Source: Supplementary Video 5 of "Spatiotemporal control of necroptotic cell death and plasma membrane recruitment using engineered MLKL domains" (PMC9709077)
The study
MLKL is the protein that carries out necroptosis, a form of programmed necrotic cell death. The authors fused part of human MLKL (residues 1–140, with an N-terminal FLAG tag) to CRY2olig, a plant photoreceptor module that oligomerizes under blue light, and test what light does to cells carrying it.

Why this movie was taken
It tests local stimulation. Live human HEK293T cells express FLAG-MLKL-CRY2olig-mCherry. The single greyscale panel is the mCherry channel, showing where the fusion protein is; brightness differs between cells with expression level. Blue (488 nm) light was applied only in a small area, described as marked by a blue circle, using a digital mirror device, while the whole field was imaged for mCherry. Spinning disc confocal. The printed clock, apparently min:s, runs from -00:30 to 08:00 over 12 frames; light was given at 00:00 and negative times are before it. No scale bar is visible in the first and last frames.

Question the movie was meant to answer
What happens over time to the fusion protein and to cell shape inside and outside the illuminated area?

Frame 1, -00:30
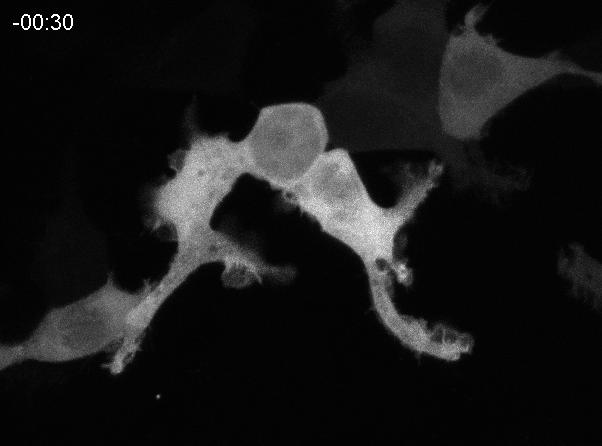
These HEK293T cells carry a necroptosis effector whose clustering has been put under the control of light. In natural necroptosis, RIPK3 phosphorylates MLKL's pseudokinase domain. MLKL then oligomerizes, and its N-terminal four-helix bundle binds plasma-membrane phosphoinositides and breaches the membrane. The fusion keeps the helical bundle but lacks the pseudokinase domain, so CRY2olig clustering under blue light is meant to replace the upstream signal. mCherry is excited at wavelengths CRY2 barely absorbs, so imaging alone should not trigger it. Lighting one small area asks whether oligomers and any damage stay local, or spread by diffusion of activated protein or through the injured cell.

Before illumination, the fusion appears largely unclustered: mCherry is smooth through the cytoplasm, somewhat weaker in nuclei, with no widespread puncta or continuous plasma-membrane enrichment. The large, dimmer round body is probably the nucleus of the bright cell it adjoins, thinly rimmed by cytoplasm, though a separate rounded cell is possible. The cells are spread and hold long processes with ruffled tips and fine protrusions, consistent with intact, adherent cells. Some tips already carry small vesicle- or bleb-like structures, a baseline for judging later blebbing. Dimmer neighbours express less protein, so their capacity to respond may differ. The target area is not marked yet.

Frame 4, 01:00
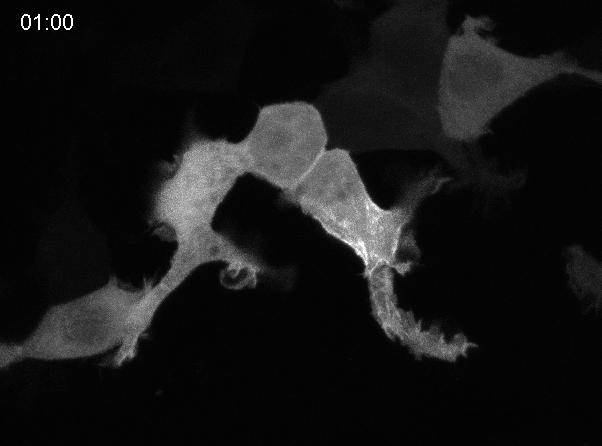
Within a minute of light onset, a substantial share of the fusion in the right-hand bright cell has moved from soluble to membrane. mCherry now lines the lower cell body's edges and forms patches and streaks there and in the long process, probably plasma membrane seen edge-on or folded. Clustering probably gives the helical bundles enough combined avidity to hold phosphoinositides.

The diffuse pool falls but is far from exhausted. It drops by roughly a fifth to a quarter in both the lower body and the nuclear region, erasing much of the nuclear contrast, while the neighbour's nucleus hardly dims. This suggests that soluble protein diffuses in and is captured where the light falls. The target is not marked; the strongest enrichment suggests it lies near the base of the process. That base now carries a bright transverse line. The process looks spikier, but it was already ruffled before light, so this need not be membrane damage, and the cell body has not swollen.

The left bright cell stays diffuse despite strong expression, so recruitment so far respects cell boundaries. The sharp line beside the round body marks its border with the responding cell, but its identity remains unresolved.

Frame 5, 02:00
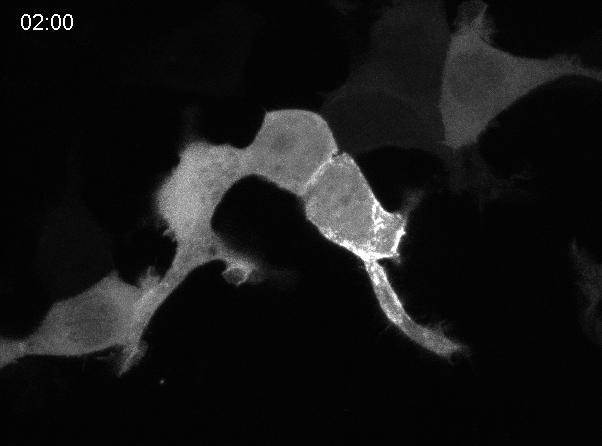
The responding cell has moved on from recruiting the fusion to changing shape. mCherry is brighter along the membrane at its lower end and now extends, more weakly and in grains, up both flanks to the border with the round body. Activated oligomers or their membrane-bound clusters have probably spread beyond the target, though scattered light could contribute. The smooth oval filling most of the cell body, with darker nucleolus-like spots, is probably the nucleus: its remaining fusion stays diffuse, without further loss this minute, while the surrounding cytoplasm is squeezed or depleted.

The side branch has largely withdrawn, and the body is shorter and rounder. The long process is narrower and has lost most of its ruffles and spikes. Cortical contraction, loss of adhesion or early swelling could each explain this; one optical plane cannot measure volume.

The border has become a thicker, granular band with a small gap at its upper end, suggesting the contact is starting to loosen. The round body and left cell stay diffuse, so the response still stops at the cell boundary.

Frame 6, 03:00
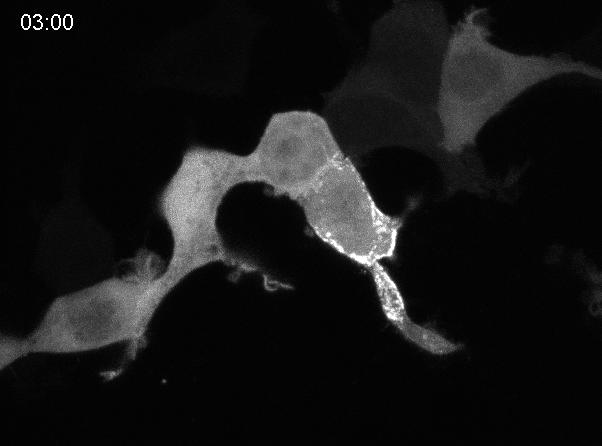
The responding cell's membrane-bound fusion is now coarsening. Streaks and fine grains along its flanks and in the near half of the long process have become discrete bright puncta, probably because oligomers merge into larger clusters, although folded or vesiculating membrane could look similar. The near half of the process bulges between a narrow base and a second constriction. Beyond that, the tip is dimmer and mostly smooth, so clusters are either confined to the area near the light or held back by the narrowing. The nuclear pool remains diffuse, and the cell body has shrunk little further, with no obvious bursting or wholesale loss of protein.

Small, dim blebs now dot the responding cell's lower flank and the underside of its contact with the round body; some may be the neighbour's ruffles. The gap has closed, so the contact was probably not loosening. A faint nuclear outline within the round body, with cytoplasm continuous to the left cell, strengthens its identification as that cell's nuclear region. Both remain free of widespread clusters, but the left cell is no longer at baseline in shape: its broad ruffled fringe has drawn in to a smoother edge, while folds rise at its far end. Neighbour remodelling has therefore begun while the responding cell is still intact.

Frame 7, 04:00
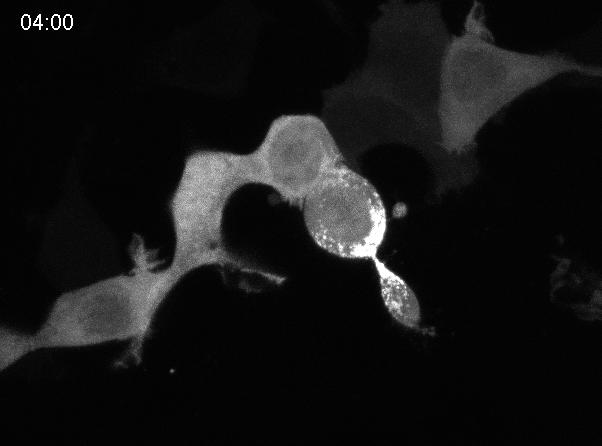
The responding cell has collapsed from an elongated shape into a nearly round body with a smooth, taut outline, the fastest shape change so far. Its corner has been pulled in, and the process has shortened into a teardrop lobe on a thin neck. Oligomers have probably made the membrane leaky, so ions and water enter while adhesion and cortical support fail; contraction alone could also round it, and one plane cannot separate these.

The fusion now forms a dense crescent between nucleus and membrane where the corner collapsed, probably clusters concentrated on gathered membrane, with some perhaps internalized. In the lobe, clusters still adjoin a smooth, unclustered region although the second constriction has gone, so limited cluster mobility or local light explains that boundary better than the narrowing.

A small round vesicle lies beside the flank, perhaps a bleb or a remnant of the withdrawn protrusion. The diffuse nuclear pool persists, arguing against gross rupture. The round neighbour, its nucleus now distinct, remains unclustered. A dim, low-expressing neighbour on the other side pulls in about a third of its ruffled skirt without clustering, so nearby cells are changing shape before any visible rupture; the cause is not shown.

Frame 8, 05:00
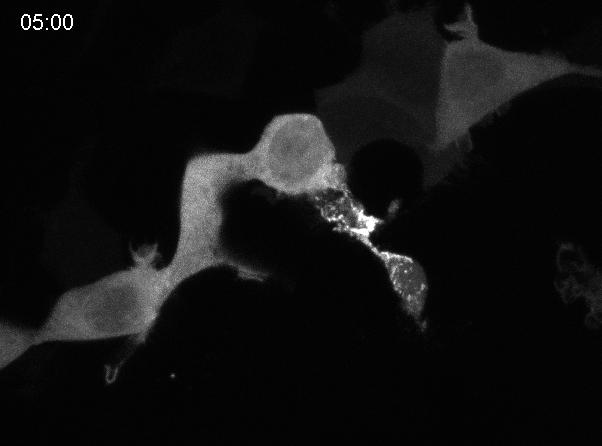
The responding cell has failed as an intact body. Within a minute its taut, rounded form is gone, replaced by a ragged remnant smaller than its former nucleus. The nucleus and most of the diffuse fusion have disappeared from view, and about half the cell's signal in this plane is lost while the neighbour's falls only about a tenth. Clustered protein persists on crumpled, probably membrane-rich material. Oligomer damage probably let the membrane rupture, releasing soluble protein while clusters stayed anchored. The nucleus need not have moved: once its diffuse fusion leaks out it would be dark. In a companion movie from this study with a DNA dye, a dying cell's nucleus stays beside its remnant after the fusion signal there drops. Part of the body lifting out of focus remains possible.

The lobe, still tethered by a thin strand, favours leakage: its area is unchanged but its smooth diffuse signal falls by roughly half. Its total signal falls by about a third, so further recruitment alone cannot explain the loss. Its puncta now line more of its edge and reach the tip, weakening the case for fixed confinement near the light.

The left cell's nuclear region and cytoplasm stay diffuse. Its arm narrows and ruffles shift, but the granular bulge at the contact could belong to either cell, so spread of injury is not established.

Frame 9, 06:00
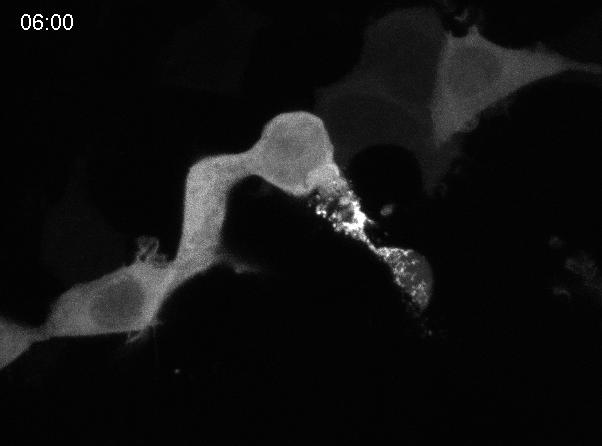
The dying cell's remnant is now breaking up into vesicles rather than shrinking further. Its crumpled, cluster-rich sheets have become rounder beads and small ring-like bodies around a dense core, probably membrane curling and resealing with the oligomers still attached. Its total signal is unchanged a minute after the collapse, which supports stable membrane anchoring of the clusters.

The lobe has become shorter and broader without gaining area, with a smooth, rounded side holding diffuse fusion and puncta crowded on the other. The diffuse signal has fallen further, by about a fifth, while the neighbour's does not fall. This fits a slower continuing leak from a compartment that still keeps some soluble protein. A few puncta trail beyond its tip, perhaps shed fragments.

At the contact, a smooth, brighter dome indents the neighbour's nucleus behind a sharp curved edge and grades into granular debris. It is as bright as the neighbour's cytoplasm and several times brighter than the dying cell's remaining diffuse pool, so it is more probably neighbour cytoplasm than a bleb from the dying cell, though a trapped bleb is not excluded.

The far end of the left cell's arm meets a dimmer body with its own nucleus. The brightness step between them has lasted since before light, which argues for two overlapping cells rather than one binucleate cell. Both remain unclustered and keep their diffuse protein, so damage still has not visibly spread.

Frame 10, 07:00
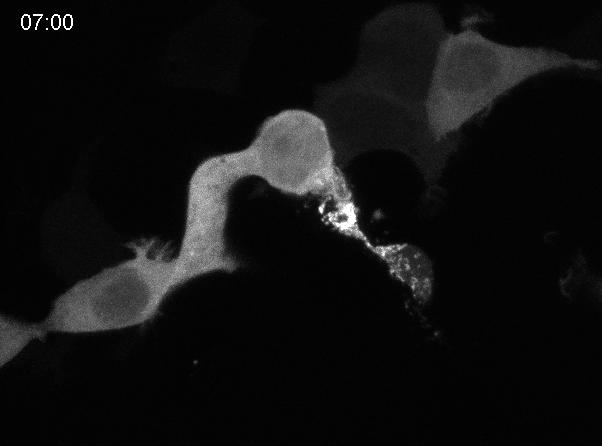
The dying cell's remnant is consolidating rather than dispersing. Its scattered beads have drawn into a dense knot around a dark hollow, probably collapsed membrane gathering or curling around a fluid-filled space, with the clustered fusion still attached. Beside the contact, a dim, elongated sac with a grainy rim now stands out, perhaps a membrane ghost or vesicle that holds little soluble protein.

The lobe keeps its punctate side and smooth bulge, but the bulge dims again while the neighbours do not, consistent with slow leakage or a small focus shift. More puncta trail beyond its tip, probably on shed fragments or retraction strands.

The dome has lost its sharp edge and now blends into a bright crescent beside the neighbour's nucleus, further support for its being that cell's own cytoplasm. A few grains there remain ambiguous, but the neighbour is otherwise diffuse. Where its arm meets the dimmer far-left cell, ruffles have reorganized into finger-like folds, suggesting an active cortex. Injury therefore remains local.

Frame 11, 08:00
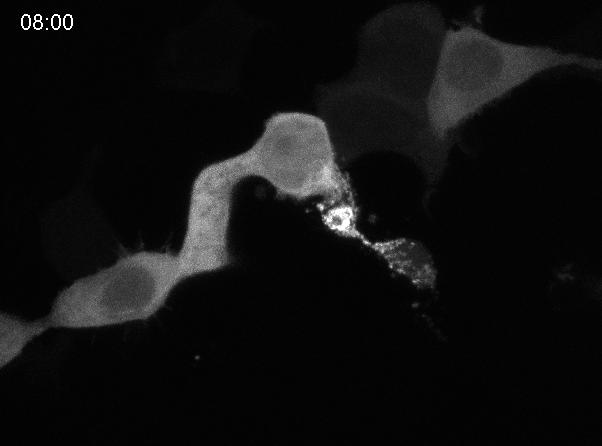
The dying cell is now mostly clustered, membrane-bound fusion. Its knot has tightened into a compact ring around the hollow, as if collapsed membrane were still curling or contracting. The lobe's outline has slackened, while its puncta remain resolvable. Its slight dimming this minute includes the puncta and is not much larger than a general dimming of the other cells, so it adds little evidence for further leakage; most of the lobe's soluble protein had already gone. The puncta trailing beyond its tip are fading or drifting out of plane.

The bright neighbour is still remodelling: its rounded nuclear end has become squarer. At the far end of its arm, the finger-like folds on the dimmer adjoining cell have withdrawn to a few thin spikes. The bright crescent beside the neighbour's nucleus is continuous with its cytoplasm, supporting its assignment to that cell. A dim round body beneath it could be a bleb or debris.

Without widespread clusters or visible protein loss elsewhere, light-triggered collapse stayed within one cell for eight minutes. Within that cell, however, damage was not confined to one spot. Later or subtler injury to neighbours remains untested.

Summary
Natural MLKL kills when RIPK3 signalling makes it oligomerize, letting its helical bundle bind and breach the plasma membrane. Here CRY2olig clustering under blue light stands in for that signal. Before light (-00:30), the fusion was diffuse in spread, adherent HEK293T cells. By 01:00 much of it had moved to membrane at the lower body and process of one bright cell, lowering its diffuse cytoplasmic and nuclear pools by about a fifth to a quarter. By 02:00 membrane signal had spread along both flanks, the side branch had withdrawn and the body was shortening. Streaks coarsened into puncta by 03:00. At 04:00 the cell was nearly round, with a cluster-rich crescent and a teardrop-shaped lobe. Between 04:00 and 05:00 the body collapsed and lost about half its signal in this plane, including its visible nuclear pool, while the lobe's diffuse signal also halved; membrane failure is the likeliest cause, with some displacement possible. Clusters stayed on the remnant, which became beaded by 06:00 and a compact ring by 08:00. The touching neighbour kept its diffuse protein but narrowed and remodelled, starting before the collapse.

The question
Partly answered. In one cell, the fusion relocalized to membrane (01:00–02:00), clustered (03:00), and the cell rounded (04:00) and collapsed (05:00). Its touching, similarly bright neighbour showed neither widespread clustering nor collapse through 08:00, so the visible damage respected the cell boundary despite contact. In a companion movie lit across the whole field, touching and dimmer cells also recruited the fusion, the dimmer ones less strongly and later, so the neighbour's silence here fits its lying outside the light. Compare -00:30, 02:00, 04:00 and 08:00. However, no target circle is visible in the frames, so inside and outside are inferred from the response, and spread within the cell cannot be measured against the lit area. Only one cell responded, and no dye reported permeability, so lytic death is inferred from shape and protein loss.

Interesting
1. The nucleus lost about a quarter of its fusion in the first minute, then kept a diffuse, unclustered pool until 04:00. Early loss may be soluble protein leaving to be captured in the cytoplasm; what remains may exchange slowly, lack a suitable membrane or lie outside the light. The pattern is clear; the cause is uncertain. Illuminating the nucleus alone, or comparing CRY2olig-mCherry without MLKL, would help separate these.

2. Visible recruitment preceded collapse by about three to four minutes. In TNF-driven necroptosis, MLKL must accumulate at the plasma membrane past a threshold (PMC7305196), and with another light-activated MLKL cells shed membrane before failing (PMC11967802). Either could explain the delay here. It is clear in this one cell; the mechanism is a guess. Permeability and calcium reporters, graded light doses and ESCRT-III inhibition could test it.

3. The unclustered bright neighbour changed from a ruffled, broad cell to a smooth, narrow arm, and a dim neighbour withdrew its ruffled skirt. Both changes were under way by 03:00–04:00, before the collapse, so contents spilled at rupture cannot have started them. Early leakage, lost contact, stray light or a field-wide effect could. The change is clear; its link to the dying cell is not. In companion movies, neighbours of dying cells did show calcium rises and brief membrane signalling around rupture, so a later contribution is possible. Imaging unlit fields, adding apyrase and illuminating cells without touching neighbours would test it.

